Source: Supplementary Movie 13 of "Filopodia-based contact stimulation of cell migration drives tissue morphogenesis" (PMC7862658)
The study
The authors culture pupal Drosophila testes outside the animal, from about 33 h after puparium formation, and film young muscle cells (nascent myotubes) moving over the testis surface. They test how contacts between cells, adhesions to the matrix and the actin cytoskeleton contribute to this movement, using RNAi, inhibitors and laser ablation.

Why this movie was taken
It compares normal myotubes with myotubes in which the cell-cell adhesion protein N-cadherin is knocked down by RNAi (with the muscle driver mef2-Gal4). Left panel: wild type (WT). Right panel: ncad RNAi. Both express FAT-EGFP, a reporter targeted to cell-matrix adhesions, which also gives a diffuse signal in the cell body. The greyscale is inverted, so darker means more signal. The printed clock runs from 0 to 60 min over 31 frames, about 2 min apart. Scale bars 10 µm.

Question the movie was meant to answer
How do the arrangement of the cells, their edges and their cell-matrix adhesions compare between wild-type and N-cadherin RNAi myotubes over an hour?

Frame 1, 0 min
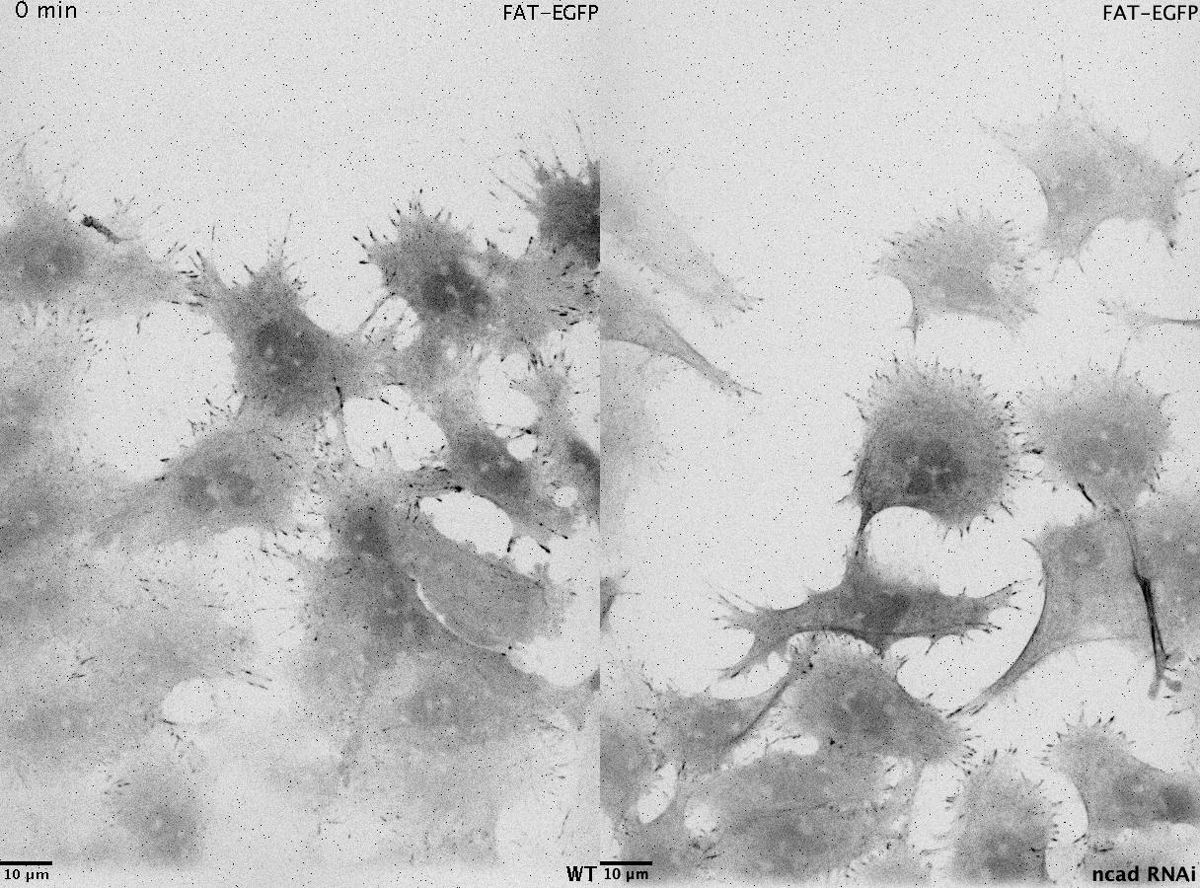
Nascent myotubes, small muscle syncytia, are crawling as a sheet over the pupal testis, which they will eventually wrap in muscle. Each grips the underlying matrix through integrin adhesions, marked here by FAT-EGFP, while actin-rich, finger-like protrusions carry new adhesions outward. N-cadherin joins neighbouring cells, so knocking it down tests whether those contacts merely hold the sheet together or also influence where cells protrude and adhere.

The wild-type myotubes already form a connected network: broad cell bodies and bridges meet around enclosed gaps, and cells at the front extend adhesion-tipped spikes into open territory. Adhesions are not confined to that front, since short streaks also line the gaps and lie beneath cells further back.

With N-cadherin reduced, the cells are more scattered, with wide bare spaces between them, although some still touch or remain linked by thin tethers. The rounded cell near the middle has short, radially pointing adhesions around most of its margin, as expected if few neighbours restrict where it protrudes. Others have smooth, inward-curving edges slung between anchored points, probably contractile actin cables under tension, though FAT-EGFP does not show actin. One frame cannot reveal direction of travel or adhesion turnover; the coming hour can.

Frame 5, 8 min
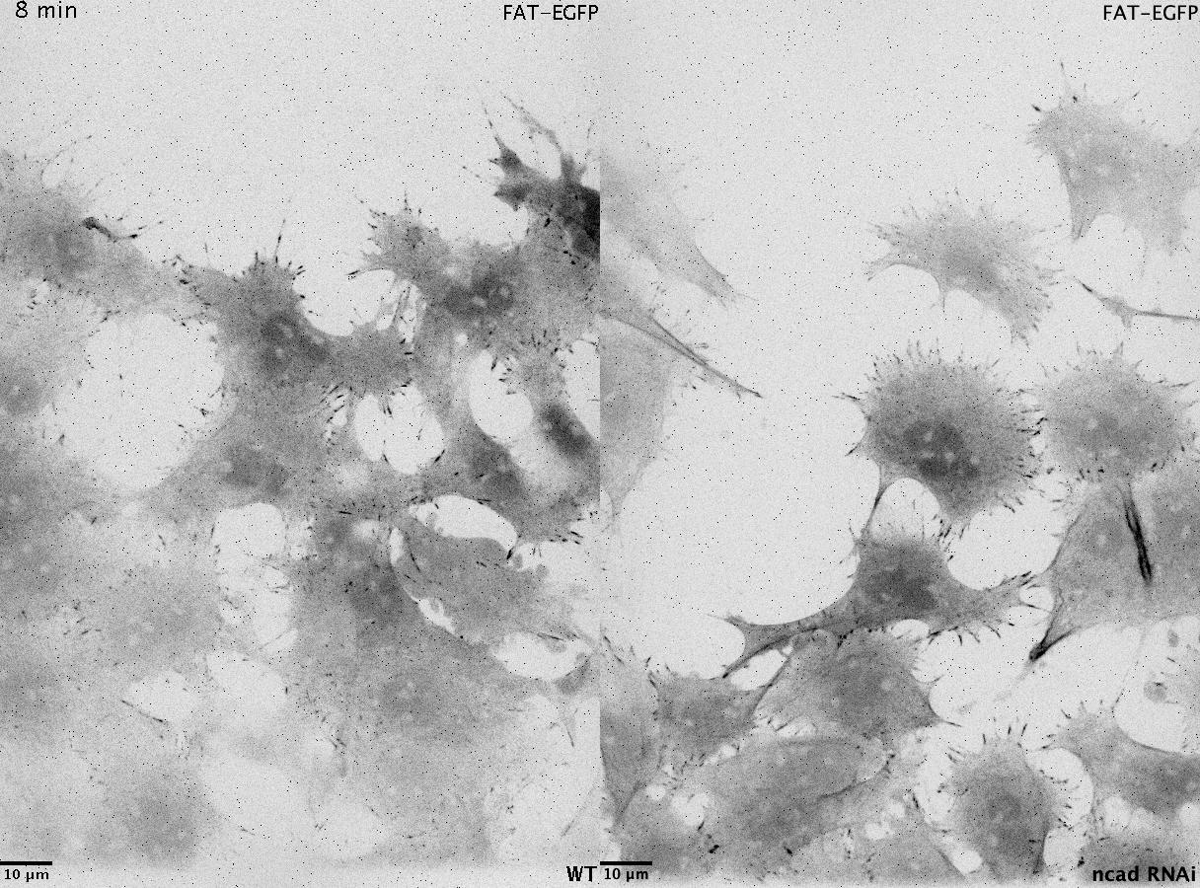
The N-cadherin-depleted myotubes are remodelling their grip quickly, but largely one cell at a time. The large cell on the right keeps a tapered tail anchored near its neighbour until 6 min; by 8 min the tip has let go and recoiled about 18 µm into a dense, blunt end, leaving a faint trail. Sudden recoil after slow thinning suggests contractile tension overcoming the last adhesion. Above it, the thick paired strand also shortens toward its cell, shedding a small fragment. Meanwhile the elongated cell beneath the rounded one sends fine spikes into the gap between them, so losing N-cadherin has not stopped protrusion or adhesion formation.

The wild-type cells remodel too, but stay linked: gaps widen and round up among the rear and right-hand cells while the bridges around them hold, and the rightmost front cell extends long, branched protrusions outward. Cohesion here evidently tolerates holes, probably because N-cadherin contacts share the pull. In both populations several cell bodies have already crept a few micrometres toward open territory, so movement as such does not wait on normal N-cadherin levels.

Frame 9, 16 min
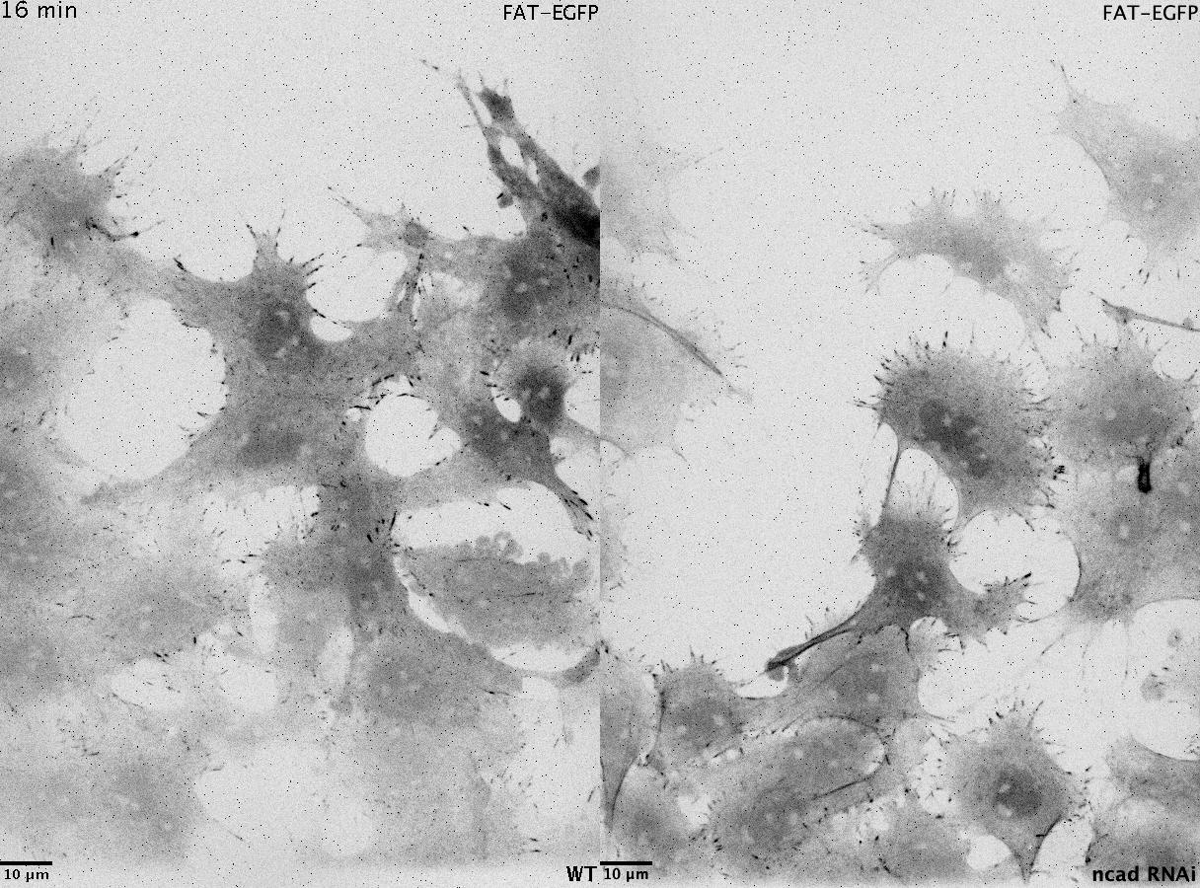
Wild-type myotubes are reshaping gaps in both directions, closing some while opening others. The dark-bodied cell on the right spreads over its neighbouring gap, shrinking it from a long oval to a small hole as short adhesions form in a fan around its advancing edge. Just below, another cell peels away from the bridge above it and retracts. Its free margin carries rounded lobes and few adhesions, probably blebs pushed out by internal pressure where grip has been lost. The bridge above it narrows at its outer end, where a new opening appears, but still holds, and the rightmost front cell keeps reaching into open territory, so a local detachment does not break the network.

N-cadherin-depleted cells shed old attachments as they move. The large right-hand cell's tail disappears into an inward-curving edge, the paired strand collapses to a stub, and the elongated cell's forked tail merges into one shorter cable, consistent with contraction. The rounded cell keeps adhesions around much of its margin, yet its body has travelled roughly 8 µm since the start, away from the elongated cell and the tail that still links them. A ring of adhesions therefore does not mean balanced pull; grip toward the open side is probably already winning.

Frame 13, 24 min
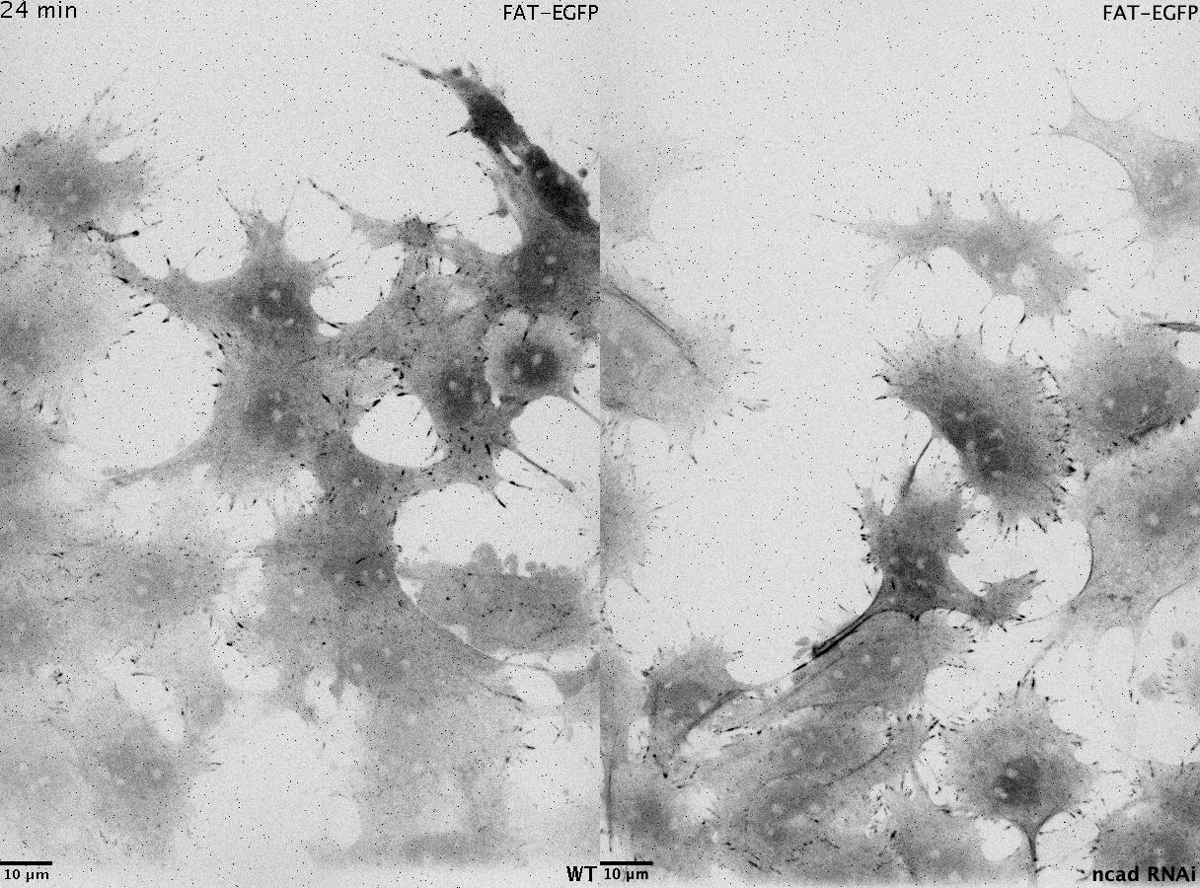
The rounded N-cadherin-depleted cell continues to polarise away from a narrowing link. Its second, tapered connection to the elongated cell below is gone by 20 min, leaving one thin tether. The edge facing its neighbour becomes smooth and inward-curving, while adhesions stay dense along the opposite margin and the cell body keeps shifting that way, as expected of a cell pulling on its better-anchored side. Contact is not simply lost, however: the elongated cell follows, sending a pale lamella and spikes across the space between them, and their tips reach the rounded cell's edge by 24 min. The follower's long tail also shortens, and the cell at the left sends a spiky, adhesion-rich fan into free space. Spreading and forward movement both work without normal N-cadherin levels.

The wild-type dark-bodied cell has all but sealed its gap by about 22 min, and adhesions then line its border with neighbours. The bridge below it thins to an anchored tail, so openings on that side grow. A large bare space also widens behind the moving cells, showing that the wild-type sheet stretches and opens as it travels. The rightmost front cell's split strand consolidates into a thicker one. The peeled cell keeps its lobes and has not respread.

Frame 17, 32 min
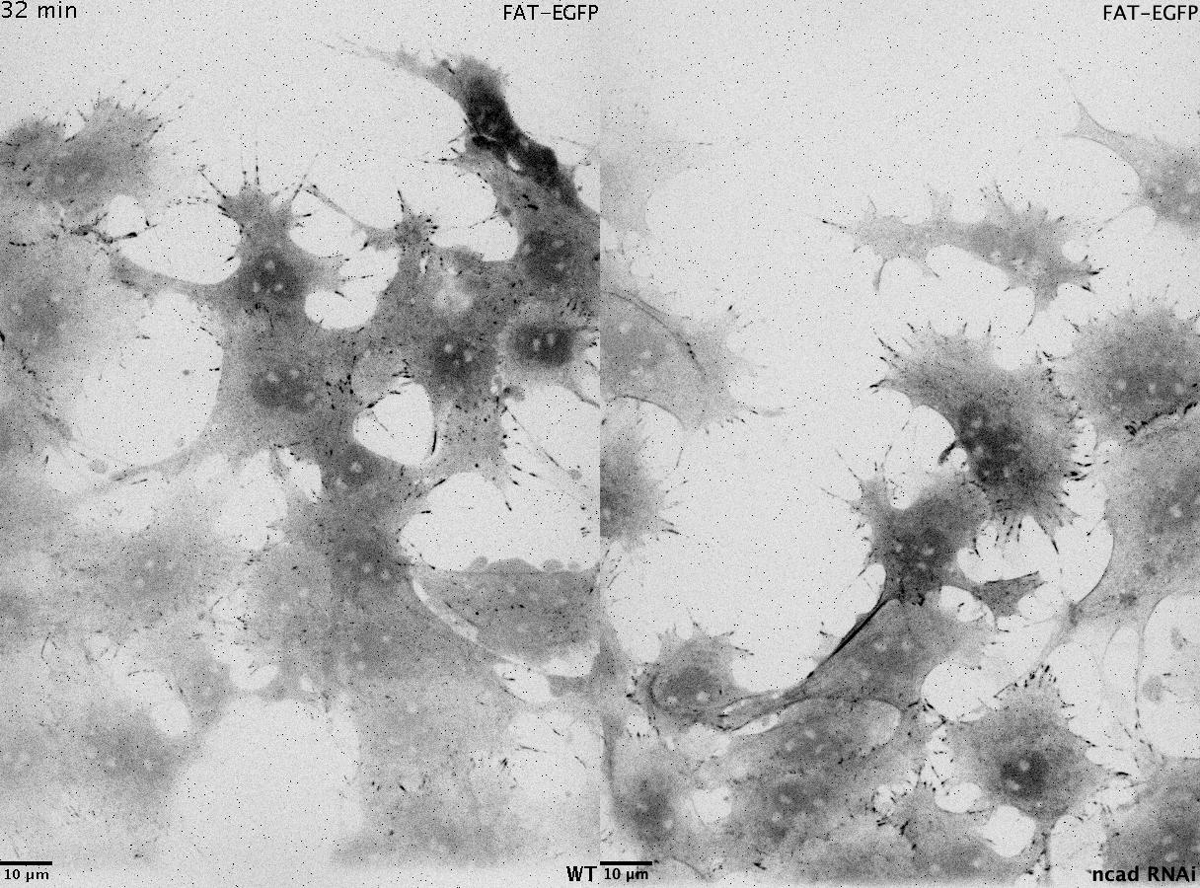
N-cadherin-depleted myotubes replace a failing tether with a new contact. The elongated cell's broad, pale front meets the rounded cell's edge by about 26 min, before the thin tether gives way; the tether's foot stays in that front at 28 min, is free by 30 min, and then pulls back into a dense stub on the rounded cell, consistent with release of contractile tension. By 32 min the two cells share a border with adhesions along it. Contacts can thus still form, through residual N-cadherin or other adhesion molecules, or as simple overlap. Meanwhile the elongated cell's side arm thins at its base as a hole opens beside it.

Wild-type front cells extend longer, adhesion-tipped spikes into open territory, while thin strands and spikes subdivide the gap between two of them. The central gap changes shape rather than size, its upper edge thinning to a pale sheet while adhesions rearrange around the margin. Below the dark-bodied cell, the tail that was once part of a bridge separates from its cell by about 28 min and remains as a thin, adhesion-studded fibre. Wild-type links can therefore fail too, though broader ones nearby hold. The peeled cell's lobes flatten, and the crescent-shaped space along its opposite side nearly closes at 28 min before reopening.

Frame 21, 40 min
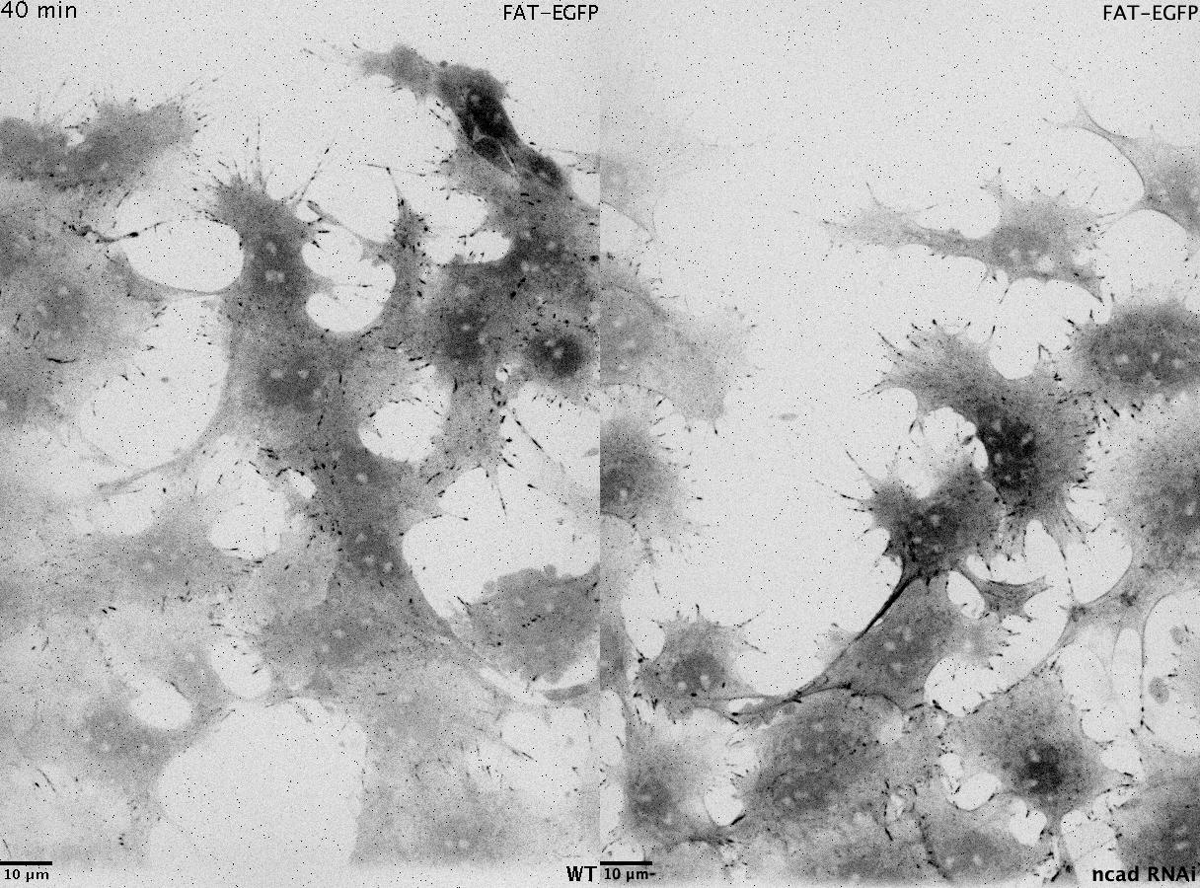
The peeled wild-type cell finally loses its lateral grip. Its lobed upper edge still spans the gap at 38 min; by 40 min its inner end has let go and rounded up, joining the crescent-shaped space to the gap above. That abruptness points to stored tension released when the last adhesions fail. The bridge beside it stays intact, so one cell can drop out without unzipping the network. Elsewhere the front keeps pushing: the rightmost cell's spike fills with cytoplasm and thickens, and the leftmost front cell spreads further into open territory.

The renewed N-cadherin-depleted contact lasts all eight minutes. Adhesions appear along that border, while the rounded cell's dense stub is resorbed, leaving a lobed edge. Overlap or residual adhesion could still explain this contact. The side arm also stays attached. Farther right, two neighbours lose the dense adhesion row between them by 34 min, but no bare gap follows: a thin lamella of the large right-hand cell fills the strip, and short adhesions line the border again by about 38 min. The rounded cell joins this junction too. These cells thus rebuild grip where they meet, rather than only losing it.

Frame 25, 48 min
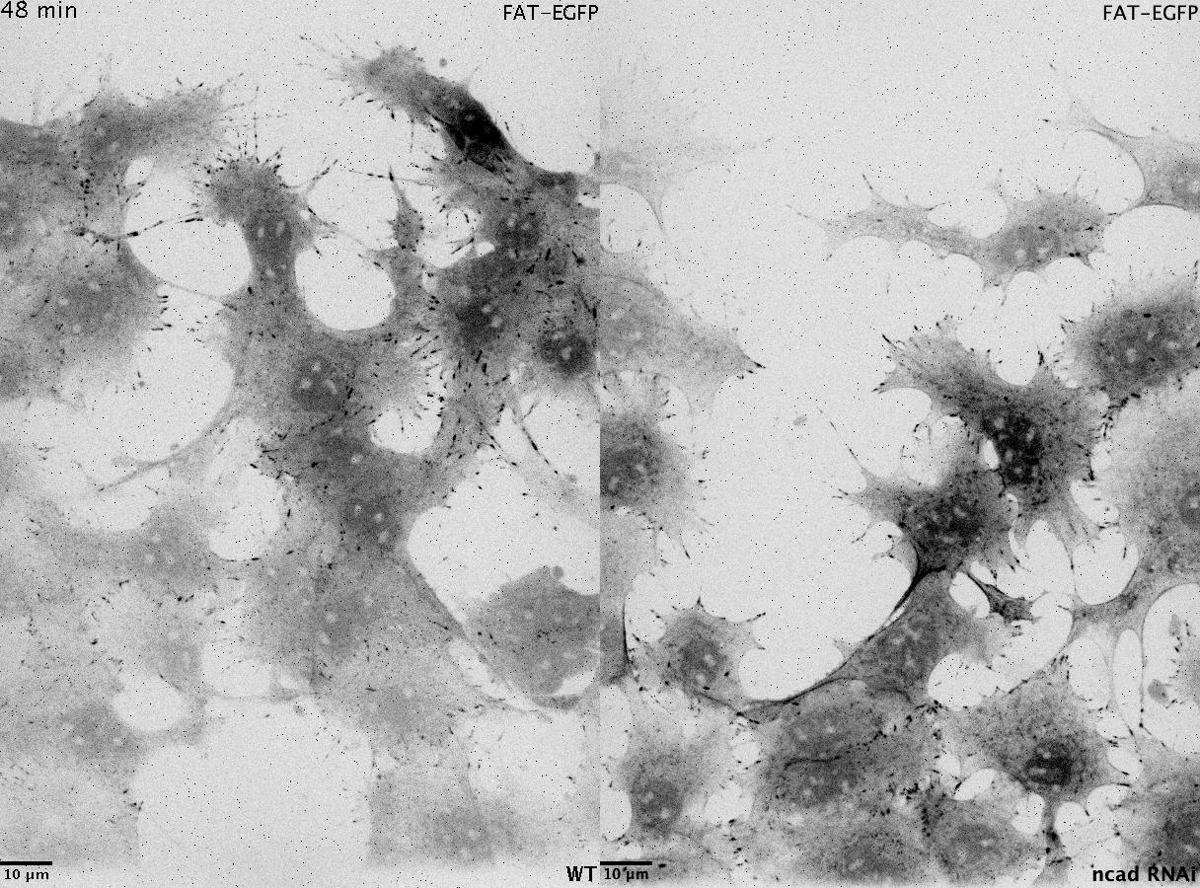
Wild-type myotubes keep advancing as a connected sheet while tension reshapes its holes. The leftmost front cell pushes its spiky fan several micrometres further into open territory, and another cell spreads adhesions into the large gap behind it. Between two front cells, the wedge that subdivided their gap withdraws by 44 min, leaving one round hole with a smooth, adhesion-poor rim, as expected if a contractile edge draws taut. The central gap is closing instead: although a narrow cleft extends upward where the right-hand cell pulls back, a thin lamella from its left-hand cell spreads in behind a comb of fine adhesions, and the bare area falls from about 138 to 83 µm². Grip and spreading advance together there.

Among N-cadherin-depleted cells, the renewed contact persists but changes shape: a pale sheet fills much of the space on one side while slits open along the other. The elongated cell's side arm condenses into a small, spiky remnant, and the pale cell at the left loses its broad fan, leaving an inward-curving edge pulled from one anchored tip. Their cell bodies nonetheless keep moving in the same general outward direction, by a few micrometres for some cells, so guidance persists even as edges retract.

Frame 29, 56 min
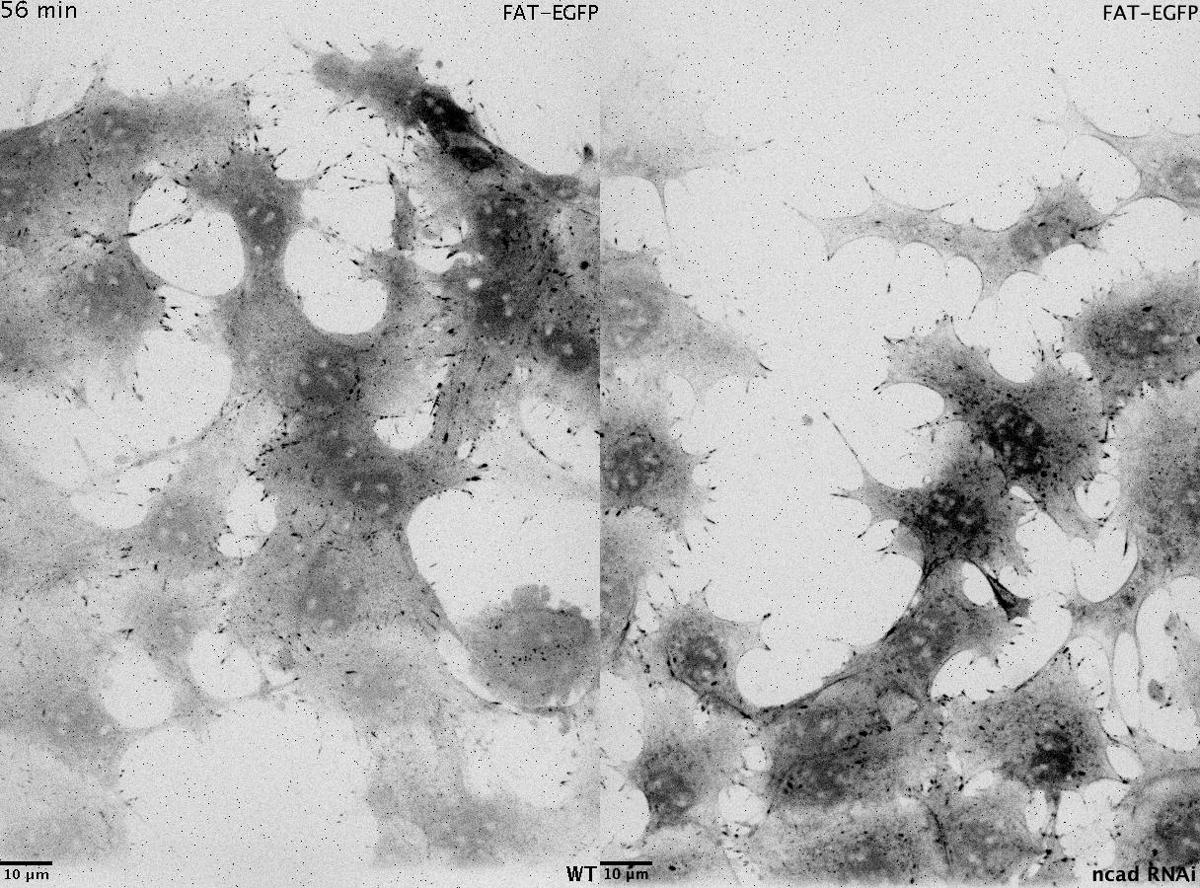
Wild-type myotubes close gaps by extending lamellae from adhesive margins, even while the front keeps moving. In the central gap, the left-hand cell's lamella goes on spreading behind its comb of adhesions and crosses most of the opening, leaving a slit above a small hole. At the front, the leftmost cell and its neighbour spread together, and the small gap between them disappears. The dense, rightmost front cell body shifts several micrometres toward them along the sheet's edge, probably pulled by its adhesion-tipped spikes. The peeled cell stays rounded and lobed; the puncta and streaks beneath it, present since before it detached, have not turned into a spreading edge.

N-cadherin-depleted cells can also fill local gaps: the rounded cell closes a small hole with the elongated cell below and broadens its border with its upper neighbour, while an opening grows on the far side of the first contact. The dense cable along the elongated cell's trailing margin thins, but its link to the cell behind stays about 8 to 9 µm wide. Local joining therefore continues, although each border stays short and is flanked by taut, inward-curving edges. The large bare area remains uncrossed.

